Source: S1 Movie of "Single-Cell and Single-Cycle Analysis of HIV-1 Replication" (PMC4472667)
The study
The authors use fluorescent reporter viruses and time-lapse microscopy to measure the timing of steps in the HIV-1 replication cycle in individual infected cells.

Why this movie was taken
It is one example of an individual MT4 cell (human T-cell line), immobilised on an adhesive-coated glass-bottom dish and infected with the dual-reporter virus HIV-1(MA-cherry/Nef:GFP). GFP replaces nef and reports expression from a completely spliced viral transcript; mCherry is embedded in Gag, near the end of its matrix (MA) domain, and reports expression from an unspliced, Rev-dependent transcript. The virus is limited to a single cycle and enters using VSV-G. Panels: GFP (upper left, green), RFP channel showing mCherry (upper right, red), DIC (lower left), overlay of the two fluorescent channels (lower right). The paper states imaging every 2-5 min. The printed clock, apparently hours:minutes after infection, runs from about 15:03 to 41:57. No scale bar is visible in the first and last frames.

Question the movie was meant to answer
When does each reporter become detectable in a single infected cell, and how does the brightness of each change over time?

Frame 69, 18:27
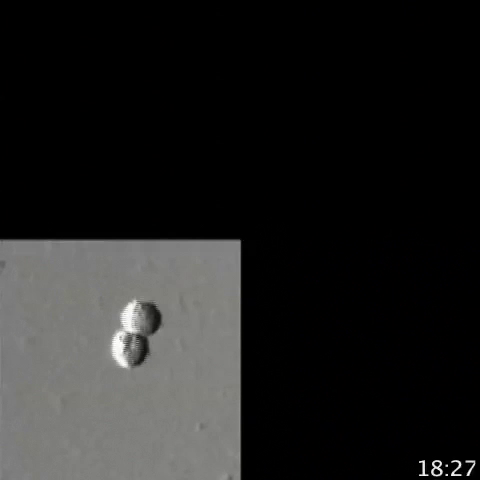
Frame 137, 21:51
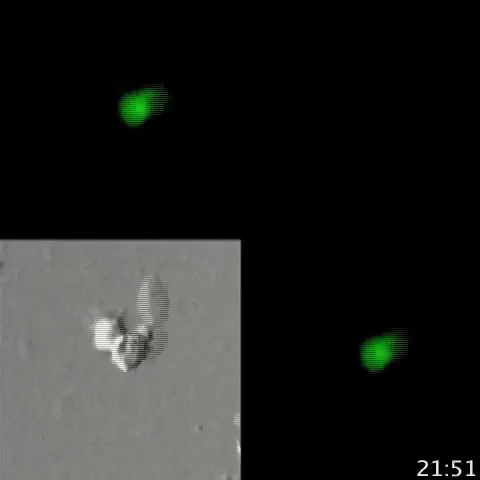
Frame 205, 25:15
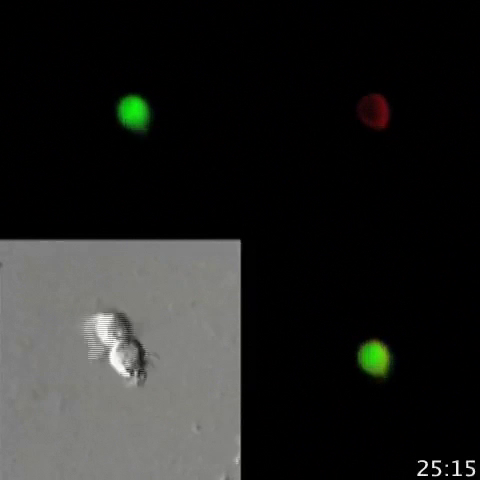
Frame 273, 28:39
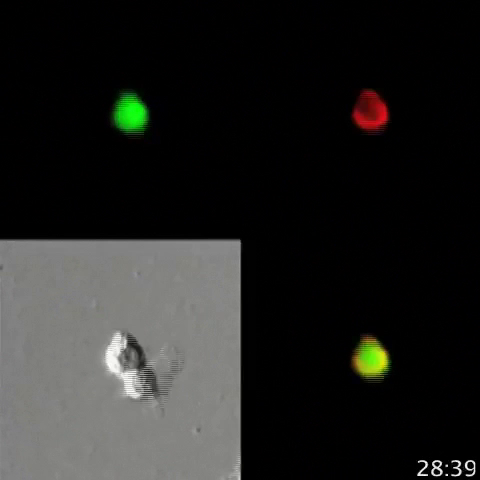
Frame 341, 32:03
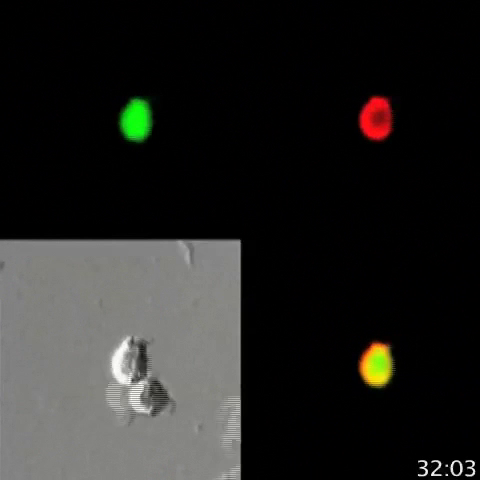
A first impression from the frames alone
GFP stops rising about 20 minutes before Gag-mCherry appears, stays flat for about 3 hours, then resumes. By the notes' readings, GFP climbs steadily, stops at about 22:20, slips by about a tenth, stays flat to about 25:40, then creeps upward, with almost no saturation at the stall. mCherry becomes detectable at 22:45. Inference: once Rev passes a threshold it may divert RNA from complete splicing quickly enough to nearly halt net GFP gain, with later growth in total transcription restoring it. Such a sharp pause in one cell could reveal switch-like Rev feedback. Cautions: the cell changes from elongated to compact and its sister overlaps it near the stall, and both reporters step together near 26:00, so focus or exposure may contribute.

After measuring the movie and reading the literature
Early HIV reporter levels off; paper reports it
In this infected cell the early viral reporter stops rising about two hours after it appears; the source paper already describes and plots this plateau in many cells and suggests the same Rev explanation, which nobody tested here.

The cause was not tested. Blaming Rev needs a Rev-defective virus and RNA counts; neither is in the movies or figures I opened. What can be checked is whether the early reporter stops rising, and when.

HIV-1 first makes proteins from fully spliced RNA. One of them, Rev, exports unspliced RNA so that Gag can be made. Here green reports the first class and red the second. Green rises from about 20:10, then goes flat from 22:24 to 25:54 (-420±630 units per hour, against 78,700 before). The fitted break, near 22:06, survives three window lengths. Under 1% of cell pixels are near the display ceiling.

The edges are weak. At 22:00 peak brightness jumps 51 levels in a frame while total signal rises 3%; at 26:00 both colours step up together. Refresh or refocusing may explain this, though background texture does not prove it. The restart therefore cannot be dated.

A slowdown is visible in all four other movies with an early reporter, but only S4 and S5 are robust and clear of the ceiling. S2 changes with the fit window and S3 is partly clipped. The late reporter, as a comparison, keeps climbing in S1, S2 and S7, but slows in S3 and inconsistently in S4. The break precedes displayed Gag in three of four dual-reporter movies and follows it in S3.

The authors' unclipped traces are the stronger evidence. By my eye count, about 51 of 59 cells flatten or nearly so; about eight are still rising. In many panels the early curve is still climbing when late expression is first marked, so a stall before Gag is not the usual order. The movie display probably reveals Gag later than their 12-bit threshold does (inference).

The paper reports the plateau in its Results, plots it in Fig 2C and S2-S3 Figs, and offers the Rev explanation in its Discussion, as a 'perhaps'. In one plotted cell lacking Vif, early GFP plateaus while a reference mCherry protein stays flat, which argues against focus or general shutdown (Fig 5B). A published model contains the same negative loop.

So the stall is seen in this cell and a slowdown is common in these published cells. Rev feedback is plausible but untested, turnover remains open, and a sharp switch before Gag is not supported. Little is new.

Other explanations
1. Turnover balancing synthesis, or synthesis falling for other reasons. For: enough for a plateau. Against: unfused fluorescent proteins are stable, the authors' own argument. About 25%.
2. Cell-wide or virus-wide decline. Against: Gag-mCherry rises about 20,000-25,000 units/h to 35:00; in the authors' one plotted Vif-deficient cell early GFP plateaus while the mCherry-A3G reference stays flat (Fig 5B; n = 1). Changes in Tat-driven transcription not excluded. About 10%.
3. Display ceiling or compression. Against, as cause of the plateau: 0.8% of pixels near ceiling here; S4 and S5 plateau at median maxima 144.5 and 176 of about 255; 12-bit traces plateau. For: S3 reaches 5-25% of pixels near its ceiling from 22.8 h. About 5% for this plateau; about 65% for sharp edges and the 26:00 step.
4. Focus, shape or sister overlap. For: shared step at 26:00; residual correlation 0.32 and 0.21. Against: half-maximum area 646-656 px from 22:20 to 24:00, and the flat reference in Fig 5B. About 5% for the stall; plausible for the 9% slip.

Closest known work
Nearest: PMC4472667 (source paper, opened): same movie, same plateau, same Rev suggestion. What is left as new is only the timing of the break against Gag onset in this cell, and that is not robust. PMC4303933 (opened, passages): model in which Rev lowers completely spliced mRNA and products can oscillate; theory, no traces of this kind. PMC9145009 (opened, passages): live single-cell imaging of unspliced RNA, Rev and Gag with Rev localisation changed; no early-reporter plateau found in what I read. PMC11878058 (opened, passages): spliced/unspliced dual reporter by flow cytometry. PMC4009772 and PMC4009778: abstracts only, reviews of Rev's control of RNA classes.

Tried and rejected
Corrected from the first version: S3 was called a clean comparison, but it has its own ceiling near 225-240, which my >=250 count missed. 'Most level off' is now an approximate eye count, 51 of 59. Results against the reading: S2 early break moves from 20.2 to 25.3 h with the window; late reporter also slows in S3 and, in one window, S4; Gag order reverses in S3; no clear 20-frame period in the background; 8 of 59 published cells still rising. Rejected: saturation or cell area as cause of the stall in S1; a fixed lead over Gag. S7 fit windows were set at 3 min per frame but its clock runs about 4.3 min per frame, so they span about 7-11 h; the absence of flattening holds in all three. Main-movie slopes after about 28 h are affected by saturation.

